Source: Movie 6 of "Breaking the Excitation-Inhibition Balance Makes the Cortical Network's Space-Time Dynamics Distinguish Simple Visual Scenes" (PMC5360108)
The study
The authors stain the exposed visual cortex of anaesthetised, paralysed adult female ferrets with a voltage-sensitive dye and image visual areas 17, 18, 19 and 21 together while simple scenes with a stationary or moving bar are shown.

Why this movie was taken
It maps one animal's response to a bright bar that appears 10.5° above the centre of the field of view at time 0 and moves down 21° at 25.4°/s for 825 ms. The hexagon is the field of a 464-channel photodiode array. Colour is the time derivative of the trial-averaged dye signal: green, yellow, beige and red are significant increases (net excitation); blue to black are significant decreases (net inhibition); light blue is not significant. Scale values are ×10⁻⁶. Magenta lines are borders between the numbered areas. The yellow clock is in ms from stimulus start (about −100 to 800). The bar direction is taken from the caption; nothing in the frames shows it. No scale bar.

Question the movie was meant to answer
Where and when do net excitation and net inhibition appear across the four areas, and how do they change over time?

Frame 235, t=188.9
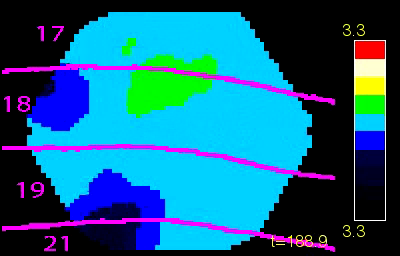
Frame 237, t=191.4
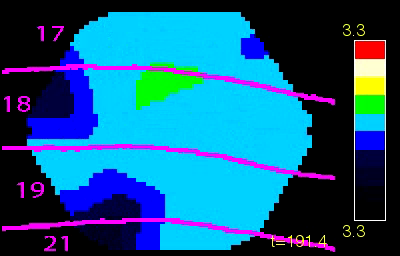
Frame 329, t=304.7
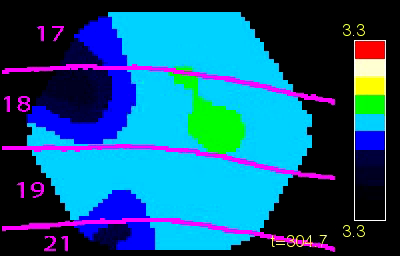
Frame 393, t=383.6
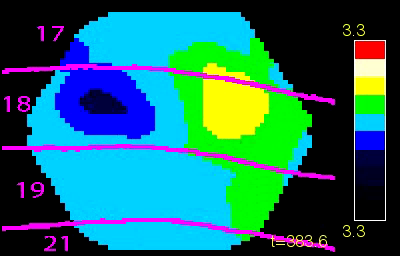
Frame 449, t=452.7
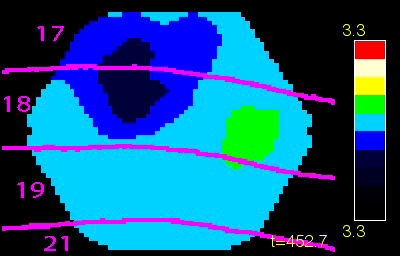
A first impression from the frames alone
The 17/18 fall glides along its map, while the 19/21 fall barely drifts and then reappears farther along. Seen: the steep 17/18 fall moves from near the trailing end at about 190 ms to roughly 70% of the strip by about 633 ms. By eye, the 19/21 fall drifts only from about 30% to about 45% of the strip over the same period. After a silent gap (about 640 to 736 ms) it returns at the far end of 19/21. Excitation does the same: near the first site until about 176 ms, then a separate start at the far end at about 374 ms. A single retinotopic trajectory carried in parallel by both maps would predict matched paths. Possible causes: larger receptive fields and lower magnification in 19/21, two discrete patches of 19/21 that code early and late path segments, or clipping of area 21 by the array edge. The two maps may therefore represent motion in different formats, one gliding and one stepwise.

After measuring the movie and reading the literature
Two brain maps seem to track motion differently
As a bar crosses the view, the falling signal moves far across one pair of ferret visual areas and little across the other, which fits a compressed second map and a display threshold better than a different way of coding motion, though this was not tested with retinotopy from the same animal.

The decisive tests, retinotopy in this animal and its unthresholded traces, cannot be run here, so the cause is inferred.

A bar sweeping down the view should draw a path on every map of the vertical meridian. The ferret has one on the 17/18 border and one on the 19/21 border. The first reader saw the fall in dye signal glide along the first, hardly move on the second, then reappear farther on.

In this one movie that is right. Between 195 and 630 ms the steepest fall goes from 9 to 68% of 17/18 but from 25 to 45% of 19/21. Nothing is significant in 19/21 at 640-733 ms; a patch at 81-86% follows. But the 19/21 fall is also absent at about 376-465 ms, and covers most of 19/21 at 541-617 ms. Excitation in 17/18 pauses too, at about 190-255 ms.

Unequal map scale explains much of the upper-field contrast. In both movies of bars starting at the centre (2 of 2), the first excitation lies at 62-71% of 17/18 and 47-49% of 19/21, and Movie 5's upward bar ends near this movie's onset sites. In degrees the two falls average 2.6 and 2.2 at 460-635 ms, RMS difference 1.1. Against this, converted speeds remain 35 and 23 deg/s with overlapping jitter ranges, the late sites differ by 2.7 degrees, the lower field would be expanded rather than compressed, and clamping favours agreement. Movie 7 shows no overall compression of excitation.

The silence is partly thresholding. Movie 15 shows this scene as one average of six animals without a significance mask. Half-fall time rises along the path in 4 of 4 areas beyond x=115, and area 19 still falls at 673-722 ms.

Something remains there. Near the 19/21 centre site, levels rise to 8.4-9.0, sink to 5.3-5.5 and rise again to 7.8-8.9; the 17/18 centre has a small plateau (4.0-4.7) and one large peak. Area 19 also steps 54 ms near x=193. Yet 17/18 dips as well far along and near the start. Clipping of area 21 does not explain area 19. Larger receptive fields, a split map in area 21 and network-wide onset and passage events are untested alternatives.

The paper reports motion in both maps, similar wave speeds and phase matching from 160 ms; an earlier paper reports a weaker peak moving along 19/21. The observation is real. A different motion format is not shown; a modest two-bout residue in one average is what remains.

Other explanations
1. Two discrete patches, or a split map in 19/21. FOR: two humps with a trough near 300 ms and fall steps in 19 and 21 in Movie 15; PMC7574738 says the horizontal meridian splits in area 21, adapted from Manger 2002. AGAINST: half-fall times increase along the map; upper-field positions roughly agree in degrees. Not tested with own-animal maps. 0.25.
2. Clipping of area 21 by the array. FOR: the area 21 strip is thin and touches the lower edge. AGAINST: area 19, fully inside apart from the flanks, shows the same trough and step. 0.15 as main cause.
3. Threshold alone, no map difference. FOR: Movie 6 hides values within +/-7e-7; Movie 15 shows 19/21 falling in the gap. AGAINST: the trough remains in Movie 15, which has no significance mask. 0.2.
4. Network-wide onset and centre-passage events added to retinotopic motion. FOR: early humps lie near 169-201 ms at nearly every x in 17-19 and late area 19 peaks cluster at 457-486 ms from x=130 to 270; Figure 1B marks early and late excitations at the 17/18 centre too. AGAINST: late peaks in 17 shift from about 322 to 511 ms along x. 0.4 as a contributor.
5. Per-site normalisation in Movie 15. It cannot create two humps at a site, but prevents amplitude comparison, and averaging six animals of unequal timing could blur or step a path; individual spread is not shown.
(Contributors can act together, so the figures do not sum to 1.)

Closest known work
PMC3691547 (Harvey and Roland 2013; passages opened) is nearest. SAME: ferrets, dye, single moving bars, four areas; a weaker second dye peak moves along the 19/21 border as the main peak moves along 17/18, with lag, and 19/21 activity extends ahead of the bar. DIFFERENT: dye amplitude rather than thresholded derivative; three 19/21 sites; no two-hump or map-scale comparison in the passages read. It speaks against a purely stepwise 19/21.
LEFT AS NEW: only the two-hump time course at the 19/21 centre site against one main hump at the 17/18 centre, seen in one averaged movie.
PMC7574738 (passages opened): ferret retinotopy diagram adapted from Manger 2002, meridian splitting in area 21; no motion responses. Manger et al. 2002 was not opened.
PMC5360108 (opened): the source paper.
PMC2936513 (search hit only): not examined.

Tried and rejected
The first centroid pass was contaminated by border and edge pixels; replaced by median-filtered blobs. Palette overflow (black inside red near 105 ms) was being read as deep inhibition and was corrected. Summed colour levels as a pseudo-VSD were not used as evidence because thresholding discards small values. A 19/21 fall with no motion at all was rejected by Movie 15. Half-fall times left of x=115 are unreliable (295-511 ms, double crossings) and were left out of fits; one area 21 column at x=127 has the same fault (182 ms jump) and lowers its r2.
Measurements against a 19/21-only trough: 17/18 also dips far along the path (0.24-0.48 of the smaller peak in 17/18 at x=270-310) and near the start in 18 (0.60-0.74 at x=50-70, late). The contrast therefore holds only at the centre and half-way sites.
Searches for ferret 19/21 map scale found no direct measurement.

